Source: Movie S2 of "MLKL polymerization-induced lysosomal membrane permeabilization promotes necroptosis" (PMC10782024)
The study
The authors induce necroptosis, a regulated form of cell death that depends on RIPK1, RIPK3 and MLKL, in cultured human cells, and examine lysosomes and the plasma membrane during it.

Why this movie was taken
To follow lysosomes and plasma membrane integrity in the same living cells. Human colon cancer HT-29 cells were stained beforehand with LysoTracker Red DND-99 (1 µM, 2 h, then washed; red, marks acidic lysosomes), then kept in 1 µM Sytox Green (green, a DNA dye that cannot cross an intact plasma membrane, so it stains nuclei only where that membrane is compromised). Necroptosis was induced with T/S/Z: TNF, a Smac-mimetic and the pan-caspase inhibitor Z-VAD-FMK. Single panel; the grey cell outlines look like a transmitted-light channel, which the paper does not state. Nikon A1R microscope, 25 min between frames, 35 frames in the file. No clock or scale bar is evident in the frames supplied, and the time from treatment to the first frame is not stated.

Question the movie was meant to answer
How do the red and green signals in individual cells change over time after T/S/Z, and how do their timings compare?

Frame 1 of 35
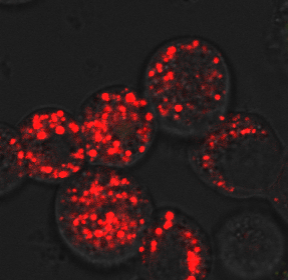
These HT-29 cells mostly still hold acidic lysosomes behind a plasma membrane that excludes Sytox. Lysosomes are kept acidic by the V-ATPase proton pump, and LysoTracker, a weak base, becomes protonated and trapped inside them. Most cells here are packed with bright LysoTracker puncta, crowded in the cytoplasm around dark, lysosome-poor areas that are probably nuclei.

From other work, TNF engages its receptor, the Smac-mimetic removes cIAPs that restrain RIPK1, and Z-VAD blocks caspase-8, so RIPK1 and RIPK3 can assemble and RIPK3 phosphorylates MLKL. MLKL then oligomerises and damages membranes. The experiment asks whether lysosomes lose their dye before, with or after the plasma membrane lets Sytox reach DNA. Because LysoTracker was washed out, its loss could mean permeabilised lysosomes, a failed proton gradient or gradual dye leakage and bleaching; it cannot separate these alone.

The cells are not uniform. One rounded cell beside the cluster has almost no LysoTracker yet no Sytox-stained nucleus. It may have lost lysosomal acidity already or loaded poorly, but its small profile also allows that this optical section only grazes the cell's edge and misses its lysosomes. A central cell shows a barely detectable Sytox tint over its probable nucleus while keeping bright lysosomes, perhaps very slight dye entry, but too weak to call membrane rupture.

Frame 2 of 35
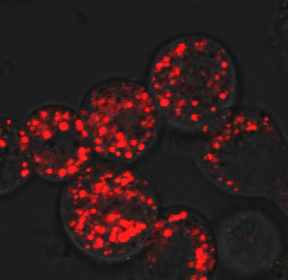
Over these 25 minutes the cells keep both barriers working: their lysosomes still retain LysoTracker, and no nucleus becomes clearly Sytox-positive. If the necroptotic pathway is already running, it has not yet produced damage these dyes can detect.

The lysosomes themselves are rearranged. In the large lower cell, many now crowd into a dense patch on the side facing its neighbour, while other cells keep scattered puncta around lysosome-poor nuclei. Lysosomes normally travel along microtubules by dynein and kinesin, so this is probably ordinary transport, perhaps with some clustering or a slight change in focal plane; it need not be a response to T/S/Z.

The central cell's faint Sytox tint has not strengthened, which weakens the idea of progressive dye entry there. The LysoTracker-poor rounded cell still excludes Sytox, so whatever the reason for its missing lysosomal signal, its plasma membrane has not visibly failed.

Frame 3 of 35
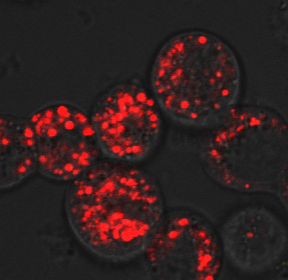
The plasma membranes still exclude Sytox and the lysosomes still hold LysoTracker, so neither barrier has detectably failed. The clearest change is in the central cell, whose outline has become smaller while its lysosomes look more tightly packed and brighter, with less diffuse signal between them. The cell may have lost some volume, crowding its organelles, or it may have rolled or shifted in focus so that a different slice is seen. Either way, brighter puncta argue against lysosomal leakage there. Its faint Sytox tint has gone, so the earlier hint was probably not lasting membrane permeability.

The large lower cell keeps its dense lysosome patch, which makes real clustering more likely than a passing focal effect, though fusion cannot be told from close packing. The LysoTracker-poor rounded cell now shows one clearer punctum, so it probably retains at least one acidic compartment, and its plasma membrane still keeps Sytox out.

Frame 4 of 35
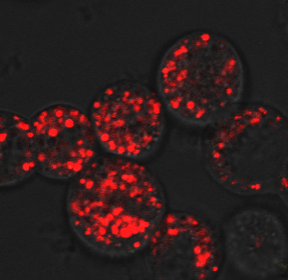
Both barriers still hold in these cells: no nucleus takes up Sytox, and the LysoTracker-loaded cells keep distinct acidic puncta. The necroptotic machinery, if engaged, has not yet opened the plasma membrane enough for Sytox to stain DNA.

The central cell no longer looks compacted. Its outline is slightly wider again, and many of its lysosomes now appear as smaller, dimmer, more dispersed puncta, with large bright ones along its lower edge. This weakens my earlier suggestion of volume loss; rolling, a different optical slice and ordinary lysosome movement explain the back-and-forth better. The dimmer puncta could reflect slight dye loss, but one interval cannot show that.

The large lower cell retains its dense lysosome patch for a third frame, so this is a stable cluster, while lysosomes in its neighbours keep shifting. The LysoTracker-poor cell's punctum has faded to a faint smudge, through lost acidity or movement out of focus, yet its plasma membrane still excludes Sytox.

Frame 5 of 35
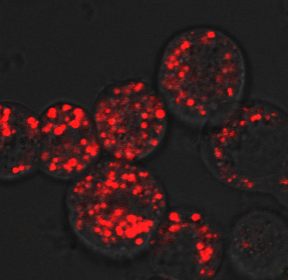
Both barriers are still working in these cells: the LysoTracker-loaded cells keep distinct acidic lysosomes, and no nucleus takes up Sytox. Any necroptotic signalling remains upstream of damage these dyes can report.

Lysosomes keep changing position. In the cell to the left of the central one, they now appear as fewer, larger bright clumps near the cell edge. Neighbouring lysosomes may have docked or fused, or brought different groups into focus; close packing again cannot separate these. Their strong signal argues against loss of acidity. The central cell's large lysosomes have left its lower edge and lie scattered among a hazier signal. That haze is probably out-of-focus lysosomes, since several puncta remain bright, so a progressive dye leak is not supported.

The large lower cell retains its dense cluster. The LysoTracker-poor cell again shows a small, clearer punctum, which favours a surviving acidic compartment drifting through focus over the lost acidity I considered in frame 4.

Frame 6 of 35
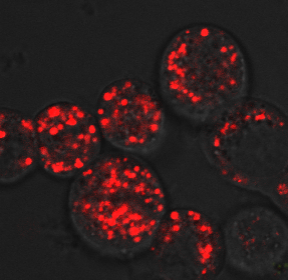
The cells still keep both barriers: their lysosomes hold LysoTracker, and no visible nucleus takes up Sytox. A faint, speckled Sytox signal is slightly clearer at the outer edge of the LysoTracker-poor cell, but it is not nuclear in shape. It could be DNA-containing debris or part of a neighbour outside the view, so it does not show that this cell's membrane has failed.

The large lower cell's dense lysosome patch has loosened into several bright clumps spread toward the cell middle. I called this cluster stable in frame 4; it now looks like lysosomes gathered reversibly, rather than fused into one mass, although cell rotation could contribute. The central cell again shows fewer, larger bright puncta beside a hazy patch, consistent with lysosomes moving through focus and not a steady leak.

The LysoTracker-poor cell now shows several small, dim puncta, strengthening the case that it retains some acidic compartments. It may be weakly loaded or partly depleted, or the optical section may catch only its edge while most of its lysosomes lie above or below.

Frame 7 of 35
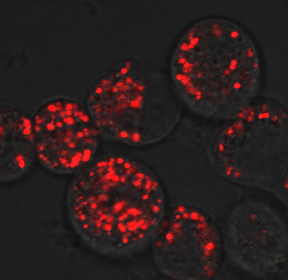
The central cell now shows a large, smooth compartment facing its upper neighbour, almost free of lysosomes and divided from the crowded cell body by a sharp, nearly straight boundary. Mottled texture and a faint rounded body inside suggest a nucleus with a nucleolus, pushed aside or turned into view, more than an empty, fluid-filled bleb. The profile is roughly 40% wider than one frame ago but only about a fifth wider than in frame 1. Frame 6 probably cut through a smaller part of the cell, so rolling or a changed section may explain much of the jump. From other work, cation entry through MLKL channels raises the cell's osmolality before explosive rupture (PMC5752838); mild swelling of that kind remains possible here but is not established.

The cell still holds bright lysosomal puncta, some dimmer and hazier, and shows no Sytox-stained nucleus, so its altered shape comes with both barriers intact. The other cells show only lysosome movement, and the speckled Sytox signal beside the LysoTracker-poor cell still does not fill a nucleus.

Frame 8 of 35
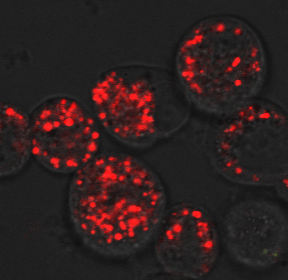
The central cell keeps its lysosome-free compartment for a second frame, so this is a lasting rearrangement, although the outline has barely grown. The faint rounded body inside persists and is probably a nucleolus, so a displaced nucleus likely fills much of the bulge. A clear, organelle-poor zone now also runs along the cell's top edge, and a slight notch marks where the bulge meets the body; local swelling or cortical detachment could add to the nuclear displacement there.

Its lysosomes are bright and densely packed again, so the dimming in frame 7 was probably focus or movement, not loss of acidity. Sytox still stains no nucleus there, so deformation continues with both barriers intact.

In the cell to its left, lysosomes now ring a lysosome-poor centre, probably the nucleus in focus. The LysoTracker-poor cell has lost its visible puncta, perhaps only out of focus. Its Sytox specks now lie within its outline, which weakens the neighbour explanation, but they remain non-nuclear.

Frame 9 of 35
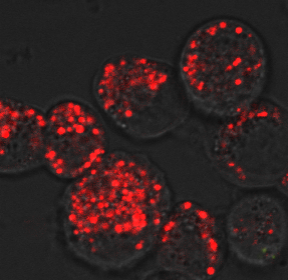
The central cell has reorganised. The side bulge and its notch have merged into a smoother outline, and the organelle-poor zone now spans the cell's lower side facing the bulge, with lysosomes crowded opposite. A bleb on a narrow neck would not readily merge like this; a displaced nucleus seen from a new angle as the cell rolls fits better, although some watery cytoplasm could lie beside it. The puncta still in view stay bright and Sytox stains no nucleus, so the altered shape still comes without detectable failure of either barrier.

The large lower cell may be starting something similar: its profile is roughly a tenth wider, with a clear crescent at its base and lysosomes packed above. Early swelling could do this, but so could rotation, and one interval cannot decide.

The cell at the left margin has moved inward against its neighbour, which is now narrower, probably from contact. The LysoTracker-poor cell shows several puncta again, so their absence in frame 8 was probably a focus effect. Its Sytox specks remain small and non-nuclear.

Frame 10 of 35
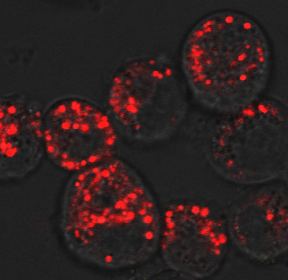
The central cell keeps its large organelle-poor compartment, but the rest of the cell body has become narrower. The lysosomes crowd to the far side behind a sharp curved boundary, with a few near the top. Its overall outline is no wider than before, so this looks like repartitioning or rolling, not further swelling. The compartment could be watery cytoplasm or a displaced nucleus.

The large lower cell weakens my early-swelling idea from frame 9: it is narrower again and pear-shaped, even though its lysosome-poor base has grown. A nucleus turning into view is probably the better explanation. Its left-hand neighbour has rounded and widened, with bright lysosomes ringing a probable nucleus, which fits released contact.

The LysoTracker-poor cell now appears larger, with more puncta around a clear centre. Rotation could expose retained lysosomes, but the neighbour at the margin may have moved in, so identity is uncertain. Sytox marks only faint specks outside nuclei; both barriers still hold.

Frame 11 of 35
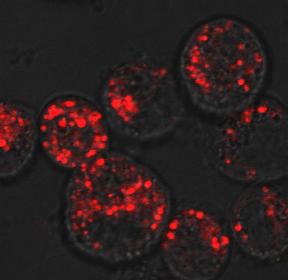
Both barriers still hold: each cell keeps distinct acidic lysosomes, and Sytox enters no nucleus. The large lower cell has changed most, broadening at the shoulder facing the central cell and losing its pear shape. Its width has now gone up, down and up again over three frames, which points to flexible shape and rolling rather than the steady swelling expected from sustained water entry. Its lysosomes are more scattered and many look smaller and dimmer, and its LysoTracker signal is about a fifth lower while the left-hand neighbour's is not. Slight dye loss could do this, but several puncta remain bright, so a different slice is also possible.

The central cell keeps its organelle-poor compartment for a fifth frame. Its remaining lysosomes have gathered into a tight bright clump beside it, leaving fewer puncta above. Its visible LysoTracker has fallen by more than half since frame 8, which general bleaching cannot explain. Lysosomes leaving the optical section as the compartment fills the profile, or saturating overlap in the clump, could do so; some true dye loss cannot be excluded. The left-hand neighbour's lysosomes again overlie its centre. The LysoTracker-poor cell shows a new bright punctum, further evidence that it retains acidic compartments.

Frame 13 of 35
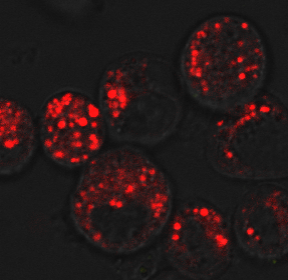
The central cell is swelling or turning along its other axis: its outline is nearly a fifth taller than in frame 11, while its width has barely changed. Inside the organelle-poor compartment a curved boundary now encloses faint texture, which strengthens the reading of a displaced nucleus. A separate clear zone above it could be watery cytoplasm, so early osmotic swelling remains possible. Its remaining lysosomes stay bright but occupy only a small clump, and its LysoTracker signal is now under a third of that in frame 1, partly because the nucleus fills the section. Sytox does not stain this nucleus.

The large lower cell has rounded up around a sharply outlined probable nucleus. Many small puncta have given way to a diffuse LysoTracker haze, with several bright lysosomes remaining. Every cell looks dimmer in frame 12, so focus contributes there, but by frame 13 the left-hand neighbour has recovered fully while the lower cell stays about a quarter below frame 11. Some of its lysosomes are therefore probably losing dye. The left-hand neighbour keeps fewer, larger bright puncta, through clustering, fusion or swelling.

Weak Sytox now marks a small rounded body beneath the lower cell, possibly debris or a cell fragment; no main cell's nucleus is stained.

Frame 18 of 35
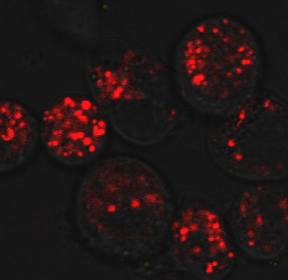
The large lower cell is losing its acidic lysosomal signal while its plasma membrane still excludes Sytox. Over about two hours its many puncta dwindle stepwise to two or three bright lysosomes within a dim haze. This persistence makes the focal shift I considered at frame 13 less likely as the main cause. Bleaching or general washout alone also fits poorly, because the left-hand neighbour stays packed with bright lysosomes under the same illumination. Permeabilised lysosomes or a failing proton gradient could both do this. The cell has not enlarged, so in this cell dye loss comes without visible swelling and before detectable Sytox entry.

The central cell behaves differently. By frame 15 it pushes out a thin-walled, lysosome-free bulge opposite its probable nucleus, and keeps it through frame 18. Local swelling or a bleb is likely, perhaps from MLKL-driven water entry, yet its lysosomes stay bright. The cells are therefore not in step, and Sytox marks only non-nuclear specks and the small body beneath the lower cell.

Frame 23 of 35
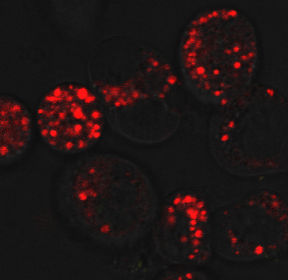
The central cell keeps its swollen form while its plasma membrane still excludes Sytox. Its lysosome-free bulge has grown since frame 18 into a broad, thin-walled dome, squeezing the lysosomes into a band between the dome and the probable nucleus. Slow growth over about two hours fits continuing water entry, perhaps through MLKL, better than brief blebbing that retracts. Its LysoTracker signal is only about a third of that in frame 1, but has held roughly level since frame 13, so the dome grows without a further clear drop.

The large lower cell dims to a faint haze by frame 22, under a tenth of its frame 9 signal, and then several brighter puncta reappear on one side. Some lysosomes therefore stay acidic and focus contributes, although the cell remains far poorer in LysoTracker than its neighbour. From about frame 20 a very weak, patchy Sytox signal also appears inside it, clearer by frame 23. It does not fill a nucleus; slight dye entry, stained cytoplasmic material or autofluorescence are all possible.

The left-hand neighbour carries several large, round, bright lysosomes, one apparently rounding up from touching puncta, which suggests fusion or swelling without loss of acidity. The cell at the right edge beside the lysosome-rich cell looks small and nearly puncta-free in frame 21 but whole again in frame 22, a reminder that the optical section alone can hide lysosomes.

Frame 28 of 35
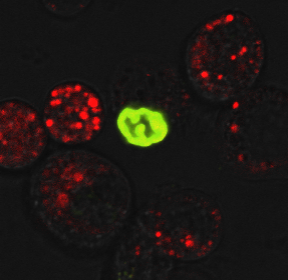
The central cell has ruptured, and its plasma membrane no longer keeps Sytox from DNA. Between frames 27 and 28 its nucleus goes from unstained to intensely Sytox-positive, the dome loses its clear outline, and only a faint granular ghost remains. Sytox confirms that the lower compartment holds the nucleus, now smaller and lobed around weakly stained areas, possibly nucleoli. The dome had already settled a little between frames 24 and 27, the outline becoming about a tenth shorter.

Its LysoTracker signal halves over the 75 minutes before frame 27, while the left-hand neighbour loses about 15%, yet several lysosomes still hold dye one frame before rupture; almost all signal then vanishes. Partial dye loss therefore precedes Sytox entry here, while the final losses share one 25-minute interval and cannot be ordered. Failing acidity or lysosomal permeabilisation could explain the decline, and abrupt lysis probably finished it.

The large lower cell recovers a little LysoTracker, but its weak Sytox patches slowly strengthen. They lie beside a round clear area and stay far fainter than the ruptured nucleus, so slight permeability is possible but rupture is not shown. The lysosome-rich cell beside it loses nearly all puncta between frames 24 and 25 without nuclear Sytox, although displacement out of focus is possible. The upper-right cell loses over 40% of its LysoTracker, more than general bleaching would predict from the left-hand neighbour.

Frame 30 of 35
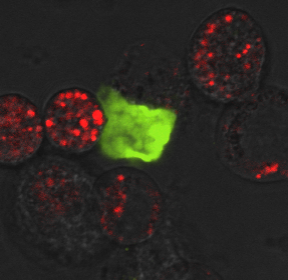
The ruptured central cell's chromatin is now unpacking and spreading. Its compact Sytox-stained nucleus roughly doubles in area by frame 29 with a lobed edge, then by frame 30 turns angular and uneven, with a dimmer sheet reaching the left-hand neighbour. The nuclear envelope has probably failed, letting decondensing DNA escape; the dimmer part may be DNA thinning out, although focus could contribute. The shrunken nucleus of frame 28 was therefore only a brief stage. The left-hand neighbour keeps bright lysosomes and excludes Sytox despite touching this DNA.

The large lower cell first reaches its highest LysoTracker signal for hours and its clearest patchy Sytox signal in frame 29, although no whole nucleus stains. Within the next 25 minutes it loses about two-thirds of the LysoTracker and all detectable Sytox patches, and its outline turns granular and less crisp. Both dyes fading together suggests that the cell moves out of the focal plane, which the abrupt brightening of the transmitted image in frame 30 also allows; collapse is possible but not shown. A cell with peripheral lysosomes has moved in beside it. The right-margin cell loses most upper puncta but keeps a bright basal cluster, so movement could explain this. The upper-right cell holds its reduced LysoTracker signal with distinct puncta.

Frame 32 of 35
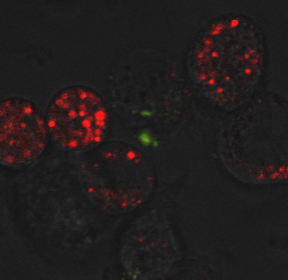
The ruptured central cell's exposed DNA is disappearing from view. Its Sytox-stained sheet dims and blurs within 25 minutes and withdraws from the left-hand neighbour; another 25 minutes leave only two small patches in the cell's faint ghost. Sytox remains in the medium, so the loss suggests DNA dispersing, being digested by nucleases or drifting out of focus, and not dye running out. Resealing of the membrane is unlikely, since the cell body has not recovered.

The large lower cell first loses its remaining LysoTracker, then fades to a granular ghost, still without clear nuclear Sytox. That fits advanced collapse or leaving focus. Given how briefly the central cell's DNA stayed visible, missing Sytox no longer safely means an intact membrane in such a ghost.

The cell beside it slides over the ghost's edge with its lysosomes regrouped at top and base. It, the left-hand neighbour and the upper-right cell keep acidic puncta and exclude Sytox, so death remains asynchronous.

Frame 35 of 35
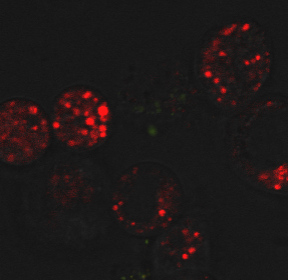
The surviving cells end the movie with acidic lysosomes and Sytox-free nuclei, while the ruptured central cell's last exposed DNA fades to faint specks, most of it by frame 34, probably through continued dispersal or digestion.

A dim LysoTracker haze reappears within the large lower cell's blurred outline in frames 34 and 35. Since the dye was washed out, it more likely comes from retained lysosomes, or another cell, returning toward focus than from fresh loading. Much of this cell's disappearance was therefore probably a move out of the focal plane, so neither complete dye loss nor collapse is shown. The small cell beneath likewise regains distinct bright puncta, so its earlier dimness was not lasting loss of acidity.

The mobile cell leaves the ghost with lysosomes ringing a large clear centre, probably its nucleus. The right-margin cell keeps a similar lysosome-free compartment beside a tight basal cluster; nuclear displacement or local swelling could explain it.

Only the central cell gives a clear order here: swelling, partial LysoTracker loss, then abrupt Sytox entry with loss of nearly all remaining dye. One cell cannot establish whether lysosomal damage causes rupture.

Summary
Times count from frame 1. In necroptosis, RIPK1 and RIPK3 activate MLKL, which damages membranes; here LysoTracker reports acidic lysosomes and Sytox reports DNA exposed by membrane failure. For about 2.5 h the HT-29 cells kept both barriers while their lysosomes moved and clustered. The central cell then changed shape (frame 7, 2.5 h), although its first organelle-poor region was probably its nucleus. Its visible LysoTracker fell to about a third of the start by 5 h, partly because that nucleus filled the optical section, then held level. From frame 15 (5.8 h) it grew a lysosome-free dome, probably by water entry. Its LysoTracker halved again from about 9.6 h, and it ruptured between frames 27 and 28 (10.8–11.3 h), when Sytox flooded the nucleus. Its DNA spread, then largely vanished by frame 32 (12.9 h). The large lower cell lost over 90% of its LysoTracker between about 3 and 9 h, partly regained it by 11.7 h, showed only weak, patchy Sytox, then probably left the focal plane. Several neighbours still held acidic lysosomes and excluded Sytox at 14.2 h, so the response was strongly asynchronous. In other work on HT-29 cells, MLKL activation also preceded death by more than 3 h (PMC7305196).

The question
The movie answers this partly. In the central cell, LysoTracker halved over about 75 min before Sytox entry (frames 24–27), while a neighbour under the same illumination lost about 15%. An earlier fall (frames 1–13) is harder to read because lysosomes also left the section. Nearly all the remaining dye vanished as the nucleus became Sytox-positive (frame 28), and those last events cannot be ordered within 25 min. The large lower cell lost most LysoTracker (frames 9–22) before a weak internal Sytox signal appeared (from about frame 20, strongest at frame 29). That signal never filled a nucleus and some LysoTracker returned, so focus, slight permeability and autofluorescence all remain open. Other cells retained LysoTracker and stayed Sytox-negative through frame 35. Lysosomal signal can therefore fall before plasma membrane failure, but only one cell shows the full sequence. Dye loss does not distinguish permeabilisation from failed acidity, leakage or bleaching, and timing alone does not show cause.

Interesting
1. The central cell kept a lysosome-free dome for about 5 h, settling slightly before rupture. Its cortex may have detached locally, or a cytoskeletal barrier may have held organelles back while water entered. I am fairly sure of the dome, unsure of its cause. Imaging membrane, actin and phospho-MLKL in three dimensions, with osmotic protection or MLKL loss, would test this.

2. Exposed DNA roughly doubled in area within 25 min, then mostly disappeared within about 100 min of first staining. Endpoint Sytox counts could miss cells that died early. The loss is clear, but digestion, dispersal and focus remain possible. Nuclease inhibition, a histone reporter and z-stacks at shorter intervals would separate them.

3. The left-hand neighbour kept large, bright lysosomes and survived despite contact with spilled DNA. Lysosomal fusion or swelling could be protective, or the cell may simply signal weakly; confidence is low. Tracking lysosome size, pH and RIPK3/MLKL levels in many cells, with untreated and RIPK1-inhibited controls, would test this.

